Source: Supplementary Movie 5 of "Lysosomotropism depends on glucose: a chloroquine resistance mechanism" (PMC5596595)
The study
The authors treat cultured 4T1 mouse metastatic breast cancer cells with the lysosome-targeting drug chloroquine (CQ), alone or with other stresses, and ask how the drug affects survival and how nutrients alter this.

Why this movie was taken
It is one of eight movies that appear to cover four media (full nutrient; serum-free; serum- and glucose-free; serum- and amino-acid-free), each with or without 25 µM CQ. Which of these conditions this file shows is unsure: the movie legend is not available and the frames carry no treatment label. Single panel, label-free greyscale transmitted-light imaging on an Incucyte Zoom at 37 °C and 5% CO2; no fluorescent marker. Images were taken hourly; the printed clock runs from day 0, 0:00 to day 1, 23:00 (47 h). The treatment lasts 24 h, then full-nutrient drug-free medium is put back for about another 24 h. Scale bar 300 µm.

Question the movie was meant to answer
How do cell shape, attachment and the area covered by cells change, if at all, during the treatment and after the return to full medium?

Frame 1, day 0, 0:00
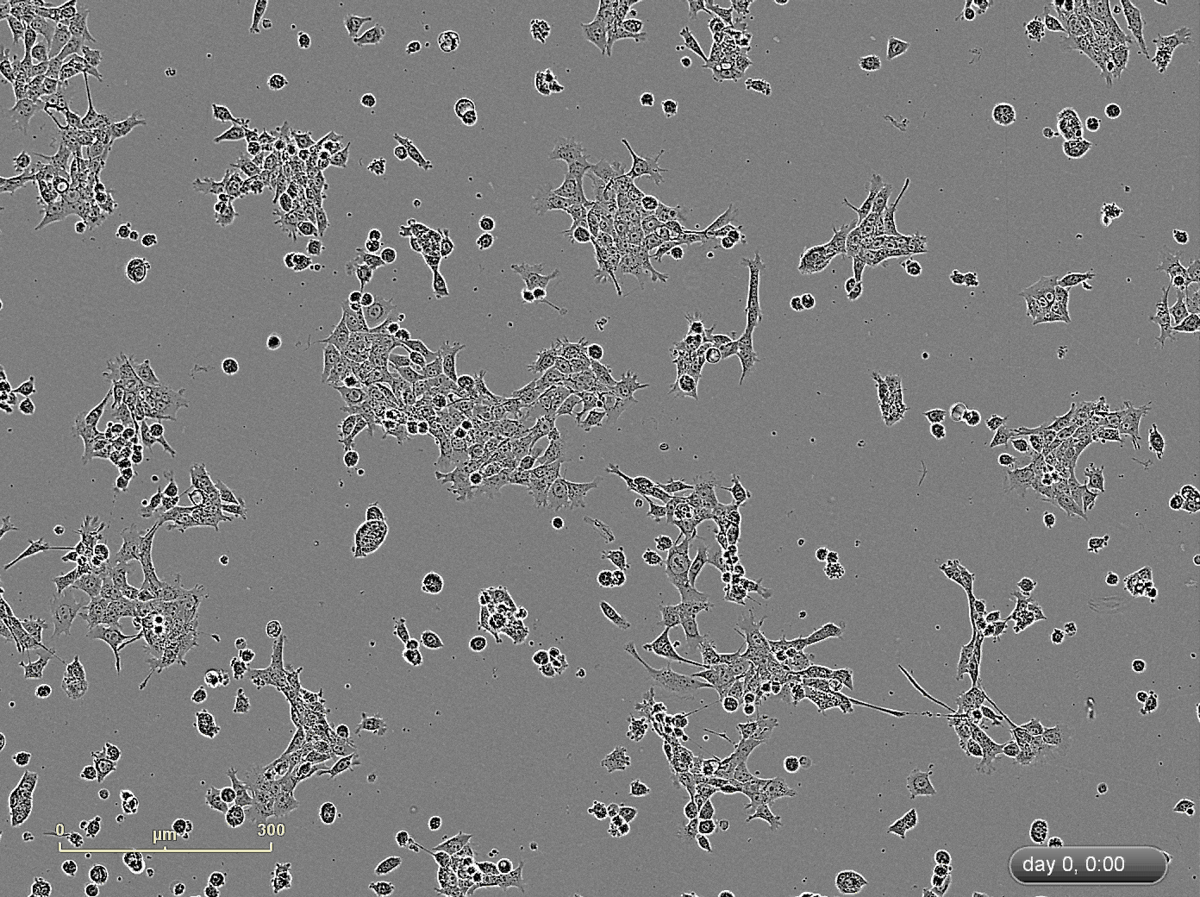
These 4T1 mouse breast cancer cells grow as cohesive epithelial-like islands. Integrin adhesions linked to actin hold each cell flat on the plastic, and cell-cell contacts, known from other work to include E-cadherin, join neighbours into sheets. Staying spread, moving and dividing all consume ATP and amino acids. When nutrients run short, cells normally lower mTORC1 activity and recycle their own components by autophagy, which ends in acidic lysosomes. Chloroquine, a weak base, becomes trapped in lysosomes and blocks that final degradation. The series therefore asks whether cells survive losing external supply, internal recycling or both, but this file's condition is unknown.

At time zero the culture is sparse and mostly attached. Islands of flattened, polygonal cells with visible nuclei are separated by wide cell-free plastic, and some edge cells send out long, thin processes. Many island margins are spiky, which could be active protrusions or retraction fibres left by cells that have just pulled back, perhaps after the medium change; one frame cannot separate these. Numerous round, refractile cells lie singly, in clumps or on the islands. They probably mix poorly attached, mitotic and dying cells, so roundness alone is not evidence of death. This is the baseline for later attachment and coverage.

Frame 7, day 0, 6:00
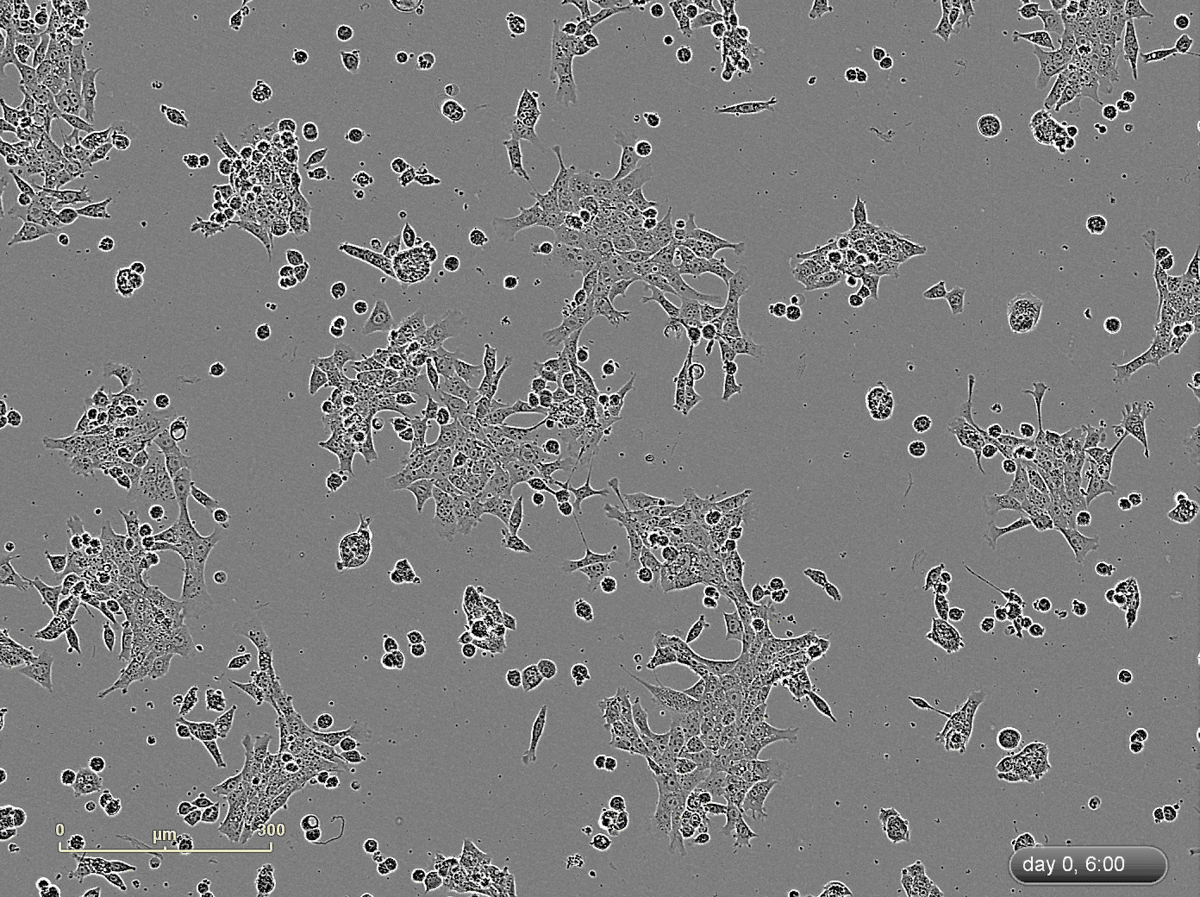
The attached cells are still motile and working as contractile sheets. Over six hours the islands reshape and spread rather than collapse, and the occupied area rises by about 15%, from roughly 31% to 35% of the field. Cells at the margins push broad, flat fronts onto bare plastic, so at least some of the spikes seen at time zero were probably active protrusions. The upper central island spreads down to join its small neighbour, and the large central island extends toward the one below it. This needs actin assembly, adhesion turnover and ATP, so energy supply has not yet failed in these cells. Smooth, concave edges between joined islands suggest actomyosin tension across the sheet.

Smaller groups fare differently: the slender chain at lower right loses its long process and breaks into compact clumps, and several other clusters draw tighter. Their cell-cell pull may exceed their grip on the plastic, or they may be stressed. Many single cells remain round. There is no mass detachment. Three unlabelled sister fields gain about 25 to 50% in the same hours, so spreading or growth here may already be weak, but starting density differs and the condition stays open.

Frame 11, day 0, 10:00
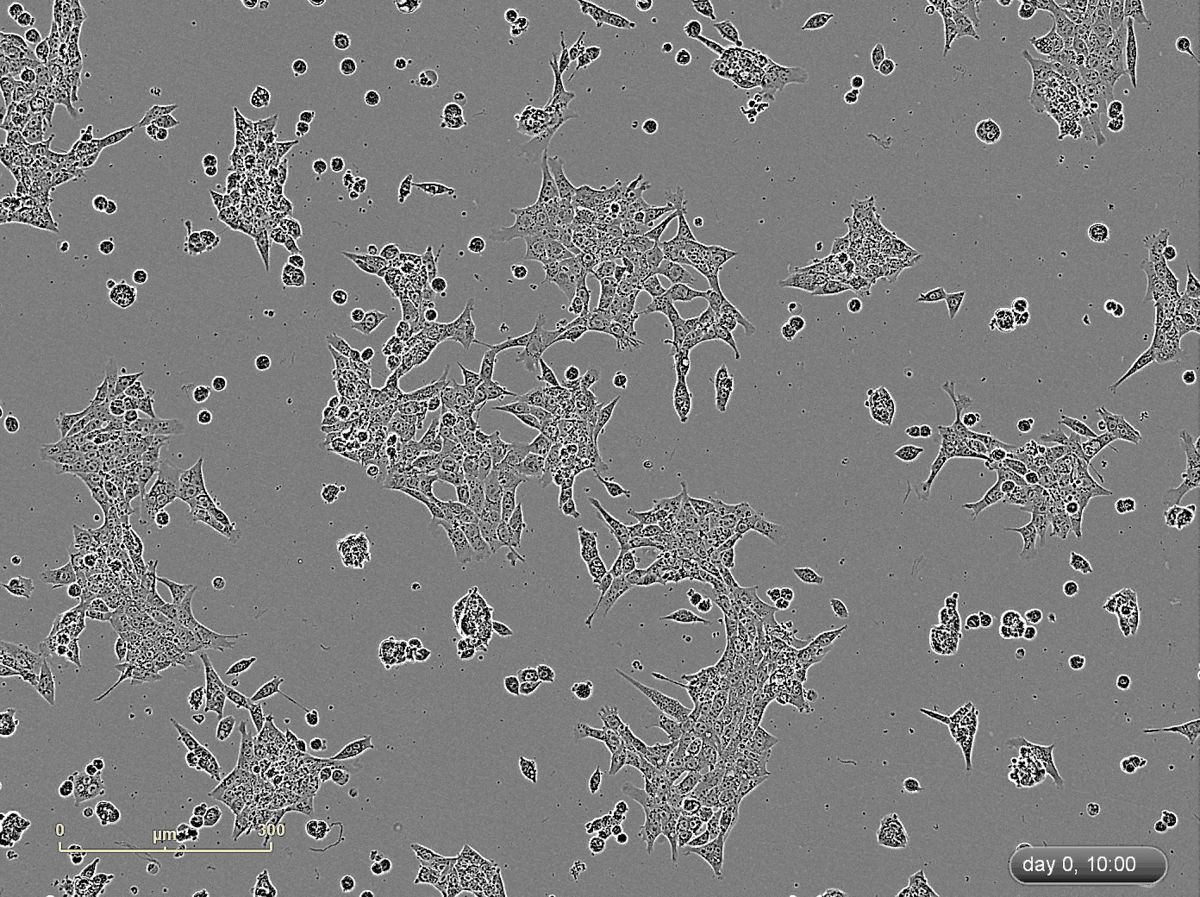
The cells are still building and remodelling contacts, with no sign of failing energy supply. By 8:00 a compact clump above the large central island has spread and joined it, and slender cells bridge this island to the one above. These bridges persist to 10:00, so they are probably load-bearing adhesions. The two islands on the left also merge into a continuous sheet. Meanwhile the link forming toward the island below the centre retracts, and gaps open or persist within the central sheet, consistent with cells pulling on one another while gripping the plastic only locally.

Several clumps put out flat edges, so compaction was not necessarily an irreversible stress response, as my last note allowed. Fewer distinct round cells sit on many islands; some probably flattened into the sheet, though detachment or the end of mitosis would look similar. Expansion has nevertheless stopped: the cells occupy 35 to 36% of the field throughout, and the islands' interiors begin to look coarser, as if cells were thickening or filling with vesicles. Cells redistribute rather than gain ground, which does not identify the medium or show whether CQ is present.

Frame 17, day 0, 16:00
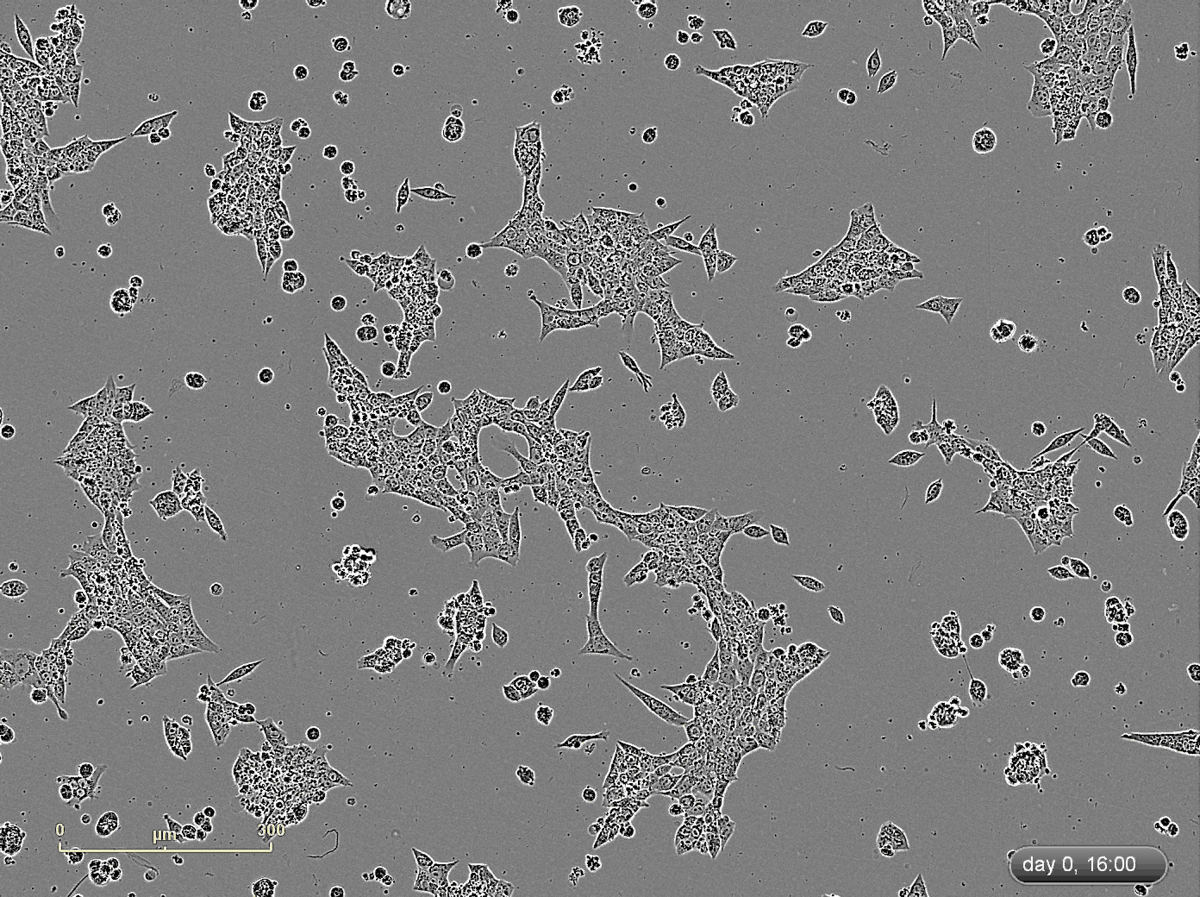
The cells are now pulling inward more than they spread, so the islands contract and begin to split at their narrow necks. The slender cells bridging the two large central islands let go by about 12:00. The upper lobe of the lower one then thins to a neck and separates by 15:00 to 16:00. On the left, a side group, cut loose by 12:00, draws into a tight cluster. Occupied area falls by about a tenth, but the smooth, flat part of it roughly halves, as expected if actomyosin tension outweighs adhesion and protrusion.

The cell interiors change as well: the cytoplasm fills with dark granules that hide nuclei clear at 10:00. This could be vesicles building up as autophagy or lysosomal clearance changes, or cells thickening as they contract. It does not single out CQ, because an unlabelled sister field coarsens too, though less.

Motility has not failed, because the large central island rejoins the one below it by about 12:00 and holds that link. The compact clump below the large central island loosens into separate, refractile round cells at 15:00 to 16:00, probably dissociating or dying. The shift favours growing stress, from nutrient loss, CQ or both.

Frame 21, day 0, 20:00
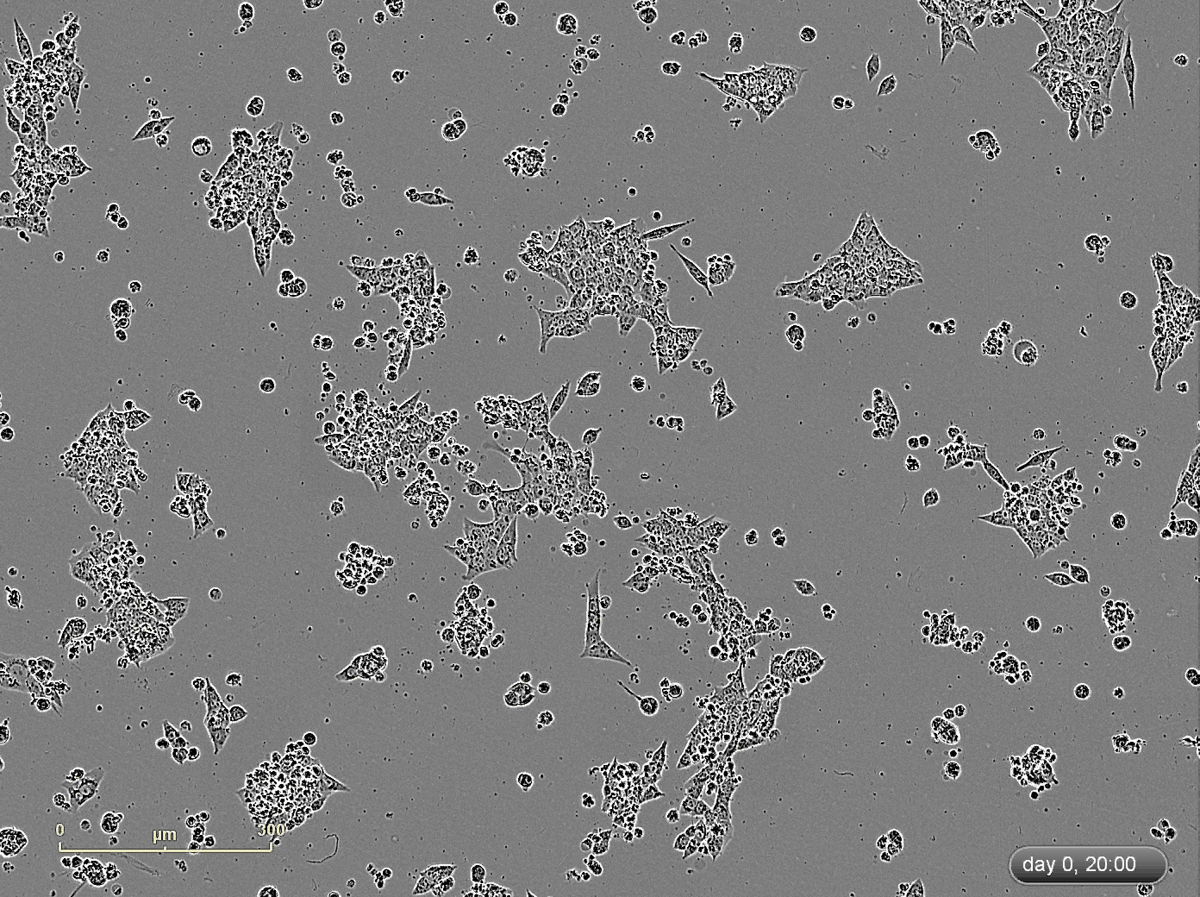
The cells now lose their grip on the plastic and on each other, so contraction turns into widespread rounding and sheet break-up. The strained links fail first: the bridge above the gap in the large central island parts by 17:00, the two left lobes have separated by 18:00, and the link to the island below thins to a cord at 18:00 and breaks by about 19:00 to 20:00. Flat cells along many margins become refractile beads. They mostly bead in place: flat, spread area halves again, to about 5% of the field, while the ground occupied by all cells falls only about 6%.

This extent makes ordinary compaction, still allowed in my last note, an unlikely sole explanation. Integrin adhesions and junctions are probably failing as ATP or amino acids run down, with or without CQ-blocked recycling. Many beads look lumpy, which suggests blebbing and apoptosis, but without a death marker some may be living, detached cells.

The response is uneven: the triangular island to the right and the slender cells below the centre stay spread. Healthy full-medium growth now seems unlikely, but the specific stress remains unidentified.

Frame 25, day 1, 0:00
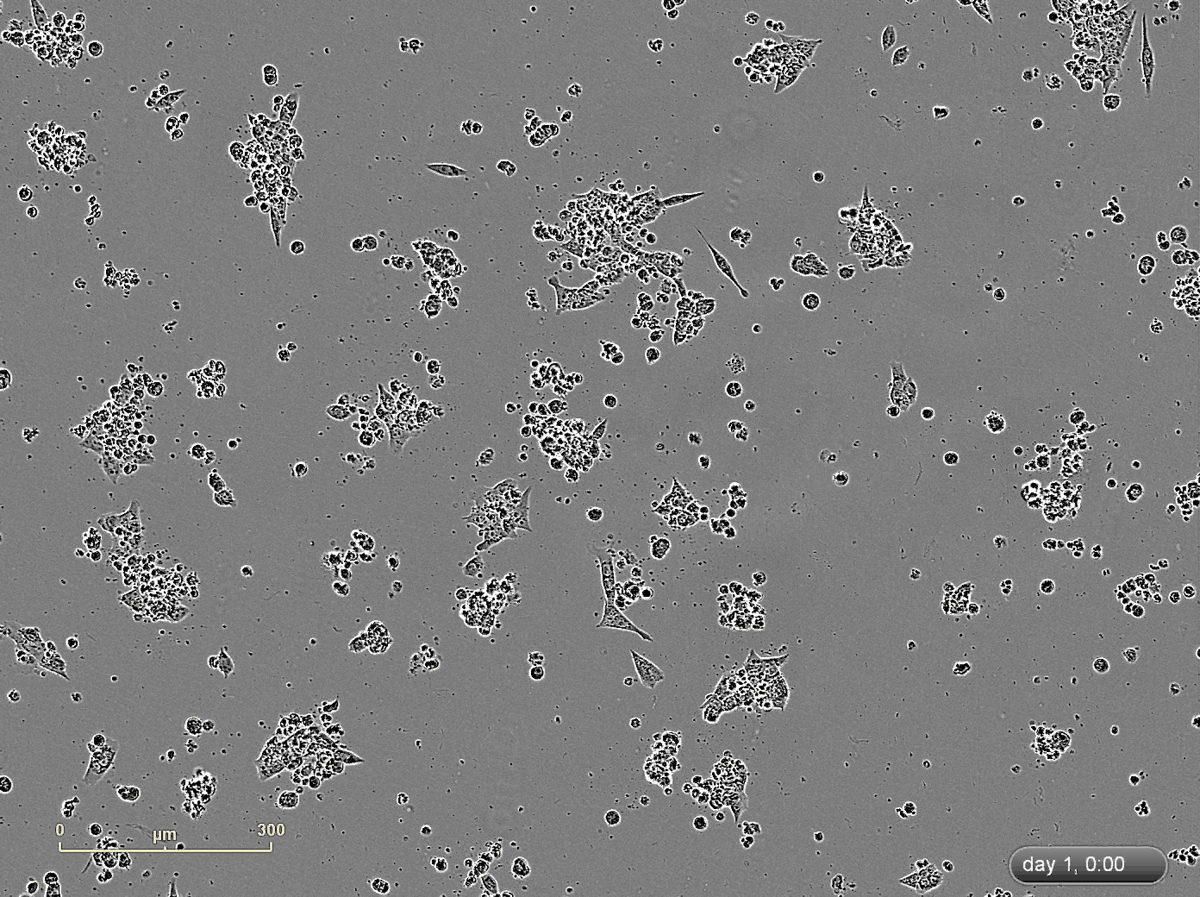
The cells keep losing adhesion, and resistance in the spread groups proves mostly delayed. The triangular island stays flat until 21:00, then sheds one corner and draws in by 22:00, and becomes a small, beaded cluster by day 1, 0:00. The long island below the centre breaks into separate clumps by 23:00. Contraction and rounding thus progress hour by hour, as expected if adhesions fail cell by cell while stress deepens.

The last hour differs: whole clumps and many round cells vanish at once, the occupied area drops from about 30% to 25% of the field, and the whole field shifts by some 45 µm. Three sister fields shift by the same amount in the same hour, so the plate was handled, as the 24-hour medium exchange requires, and flow swept off weakly held cells. The sudden loss therefore measures poor attachment rather than a burst of death. Abundant small particles and lumpy beads fit apoptotic fragmentation, though viability is unproven.

The slender cells below the centre, a few spindle cells and small flat islands still grip the plastic. These are the likeliest source of any regrowth; the stress remains unidentified.

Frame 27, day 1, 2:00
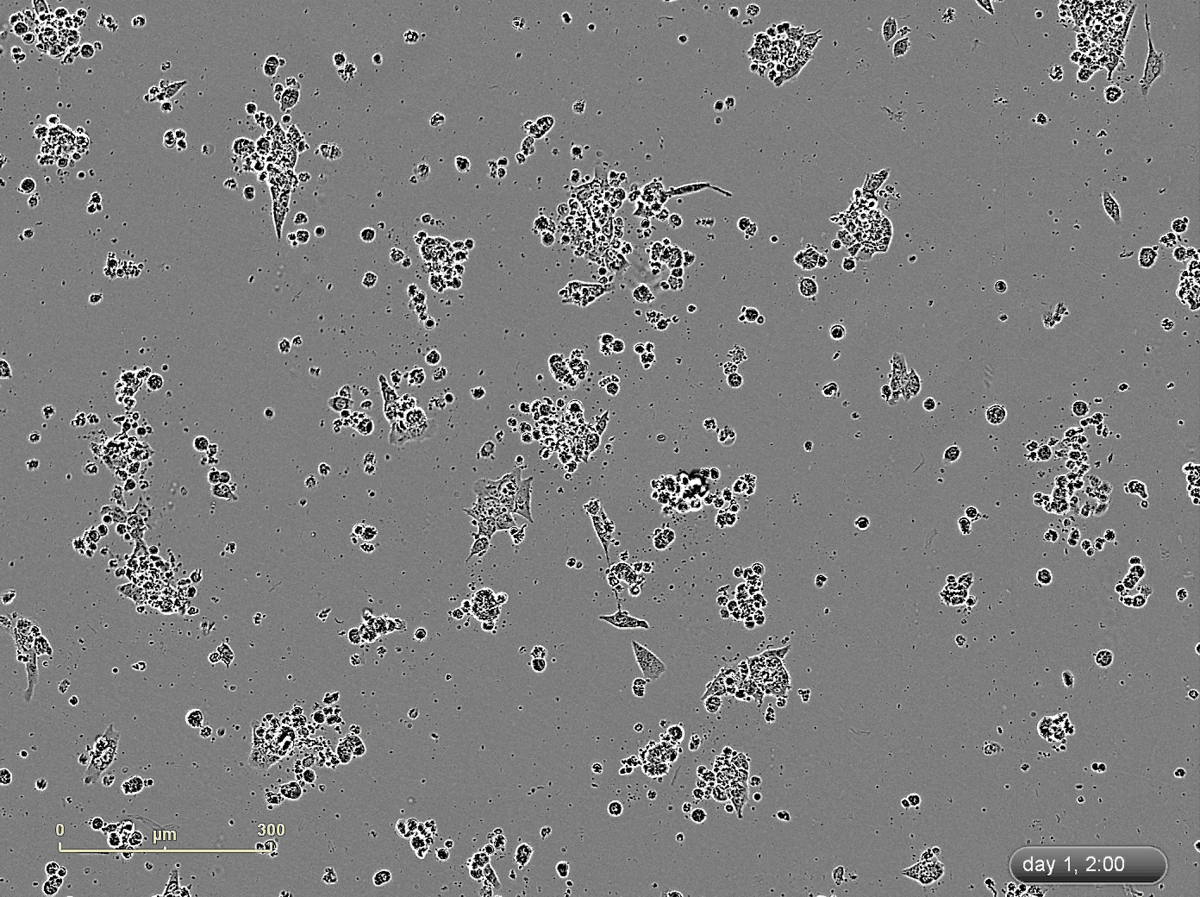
Several islands go on losing grip on the plastic and on each other after the probable return to full medium, so restored nutrients have not rescued most cells yet. The large central island splits as its lower-right arm breaks into beads by 2:00, its flat lower-left cells draw in, and a free spindle cell beside it is gone by 1:00. The lower-left island also beads up. These cells may already be committed to death, or may need longer to rebuild ATP and adhesions; if CQ was used, drug trapped in lysosomes would also leave slowly.

Loss no longer dominates the field, however: occupied area stays near 25 to 26%, and flat area edges up from about 4% to 6%. The small island left of the slender group flattens into broad, angular edges, and the spindle cell on the central island lengthens its process by 1:00, both requiring working actin and adhesion. The slender cells, which I picked as likely regrowth sources, have partly retracted, leaving two elongated cells joined by threads to a rounded cluster, so that forecast is weaker.

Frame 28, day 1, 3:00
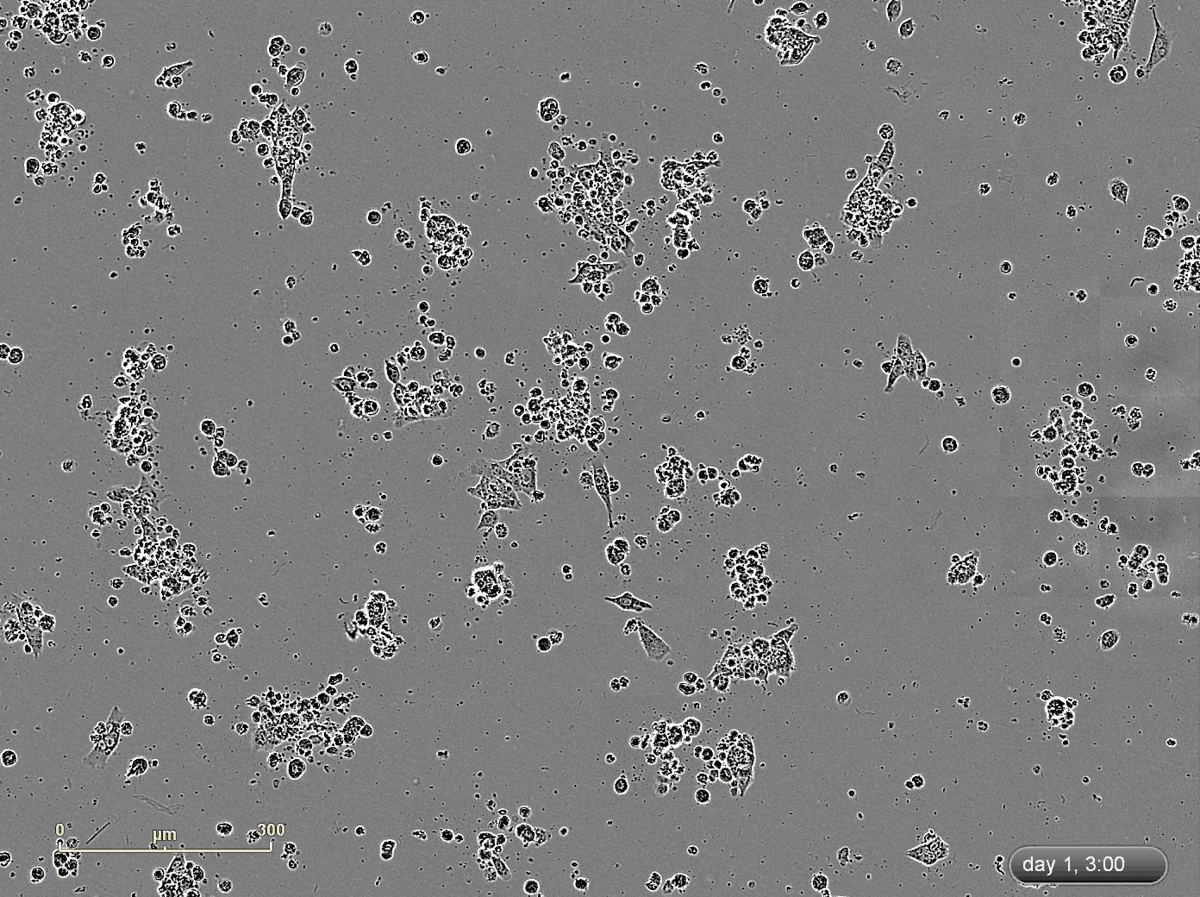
The cells now follow two courses: most clumps stay rounded or keep fragmenting, while a few attached groups begin to re-spread. The flat cells below the large central island, which drew in by 2:00, push out pointed, flattened corners again. The small island to the right of centre sprouts angular processes, and the island beside the slender cells stays broad and flat. Such edges need new adhesions and actin assembly, so these cells probably kept or are regaining ATP, and their earlier shrinkage was reversible. The probable return to full medium fits as the cause, but one hour is thin evidence.

Spreading did not guarantee survival: the spindle cell I listed as active is no longer distinguishable, its side of the central island now a beaded clump. Of the two elongated cells, the lower has lost its thread to the rounded cluster, while the upper still trails a thin tail toward it. Both remain attached, so part of my regrowth forecast still stands. The stress remains unidentified.

